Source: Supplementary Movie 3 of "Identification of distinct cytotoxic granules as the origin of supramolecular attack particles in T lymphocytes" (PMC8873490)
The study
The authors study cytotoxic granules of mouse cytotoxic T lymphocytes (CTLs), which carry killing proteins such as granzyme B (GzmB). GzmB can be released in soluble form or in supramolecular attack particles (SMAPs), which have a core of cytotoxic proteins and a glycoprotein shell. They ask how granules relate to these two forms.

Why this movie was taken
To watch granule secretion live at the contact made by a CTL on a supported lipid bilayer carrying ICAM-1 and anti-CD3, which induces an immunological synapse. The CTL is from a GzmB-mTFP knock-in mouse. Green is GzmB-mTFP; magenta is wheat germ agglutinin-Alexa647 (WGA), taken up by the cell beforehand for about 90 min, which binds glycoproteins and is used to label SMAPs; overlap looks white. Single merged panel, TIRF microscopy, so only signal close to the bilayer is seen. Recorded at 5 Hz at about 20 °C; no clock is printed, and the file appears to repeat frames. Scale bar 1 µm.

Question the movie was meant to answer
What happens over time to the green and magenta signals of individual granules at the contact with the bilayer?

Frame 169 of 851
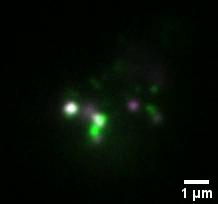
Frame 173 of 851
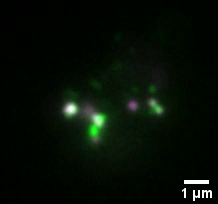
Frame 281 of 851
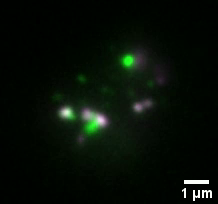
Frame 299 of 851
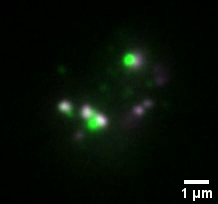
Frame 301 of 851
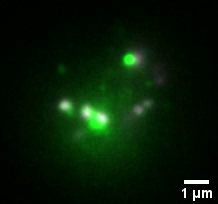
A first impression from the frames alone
WGA steps up and stays up at one granule in the same image as a GzmB cloud. Seen: at several clouds (frames 171, 223, 229, 641, 651, 733) one nearby granule gains WGA, from about a quarter to fourfold. The gain lasts after the GzmB cloud clears, and WGA never forms a cloud. Established: Alexa647 is largely pH-insensitive, so lumen neutralisation alone should not do this. Inference: the opened granule may flatten against the bilayer, its particles may be pushed into the brighter evanescent field, or densely packed WGA may dequench as the matrix expands. If general, the WGA step would mark the opening of a glycoprotein-bearing granule and separate it from fusion of a GzmB-only granule.

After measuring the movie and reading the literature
Sugar-coat label jumps when a killer granule opens
In one killer cell, 7 of 11 granzyme puffs came with a sudden, lasting brightening of the glycoprotein label at a nearby granule, an effect the source paper already plots for two granules and reads as particles left behind.

The physical cause of the brightening could not be tested: the file is a merged 8-bit movie of one cell, and no other movie of the paper carries WGA.

A cytotoxic T cell opening a granule should lose soluble granzyme and may leave particles behind. The reader saw WGA jump and stay up at several granzyme clouds. The pixels confirm it. Summed in a disc wide enough to absorb small movements, WGA steps up at 7 of the 11 clouds visible in the decoded frames: the six named and one more at 705. These seven are among the nine largest lasting gains of 418 positions; with all eleven clouds kept, none of 20,000 random draws matched. Gains are 1.55- to 5.5-fold, while granzyme changes 0.98- to 1.66-fold. Three events have no saturated WGA. Other WGA objects stay within about 6%, and green clouds do not enter red. Six of the seven steps lie within about 0.6 µm of the cloud centre; the cloud at 229 is too weak to place.

Several measurements go against a simple marker. The cloud at 747 has no step at the centres tried. At 353 WGA climbs only later and gradually. At 495 there is nothing. A large step at 585 has no seen cloud, and that object moves. At 705 a neighbour's loss contributes. The clearest negative is the granzyme-only loss at 341-343; 301 is flat by site sum. Even file frames were not decoded, and one cloud printed in Fig. 7a is missing from the odd ones, so these counts are provisional.

The best account, inferred, is fusion of multi-core granules: soluble granzyme leaves and WGA-coated particles stay, with new sub-puncta after 171 and 733. Movement into the brighter evanescent field and relief of dye quenching both remain open.

The source paper already reports this. Fig. 7b plots a WGA rise for two multi-core granules and a flat trace for a single-core granule, and the caption says remaining or increased WGA marks secreted SMAPs. Figs 5 and 8 support the same reading. What is left is a count in one cell, its exceptions, and a small timing difference: Fig. 7b draws the MCG 1 rise about 0.6 s before secretion, whereas here it is within one decoded frame of the cloud. Related papers opened show particle deposition or granzyme clouds without this live WGA step. Real, but already reported.

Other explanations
1. Lateral motion or neighbour overlap: rejected for most by 9-16 px disc sums; contributes at 705 and gives the small 301 'step'. About 5% as the whole account.
2. A WGA granule arriving from deeper and fusing at once: plausible at 171 (little WGA before) and 733 (new lobe beside the old); about 30% for those two. It is still fusion, by the depth route.
3. Arrival into the TIRF field without fusion: fits 585 and perhaps 57; for the seven it would need chance coincidence with clouds (0 of 20,000 draws).
4. Illumination, gain or compression flash: rejected, other objects steady and the step lasts. Under 2%.
5. Green bleed-through: rejected; large green clouds at 301 and 747 give no red, and WGA stays after green clears. Under 2%.
6. pH neutralisation: unlikely for Alexa647 (established knowledge, untested here).

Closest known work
Nearest: PMC8873490 (source; opened by passages and figures): same WGA increase at MCG secretion, flat at SCG, same reading. Left over: the count (7 of 11 clouds in this cell), the exceptions, and the untested cause.
PMC13035909 (opened by passages): CTL TIRF release sorted by particle deposition versus diffusion; live label IFNγ/GzmB, WGA only on fixed secreted particles.
PMC4546685 (opened by passages): GzmB-mCherry cloud and brief brightening before loss; no WGA, no lasting step.
PMC7375811 (opened by passages): GzmB-mTFP fusion as a sudden drop, Syb2-mRFP stays; no WGA.

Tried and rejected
Point-wise step detection mixed motion with gain; replaced by disc sums. My first measurement of 353 was at the wrong granule, (128,70); redone at its cloud centre it shows a delayed gradual rise, so it is no longer used as a clean negative control. I had called the 361-369 rise cloud-free; it follows the 353 cloud at about the same site. 747 was first equated with the paper's MCG 1; 731-733 fits the times better. 301 is kept as a control only by its site sum. Only odd file frames are decoded: Fig. 7a shows an SCG cloud absent from 341 and 343, so clouds can be missed, and both 'no cloud' at 585 and the total of 11 are provisional. TSP-1 in Movie 4 was tried as a proxy and mostly drops (different label and substrate).

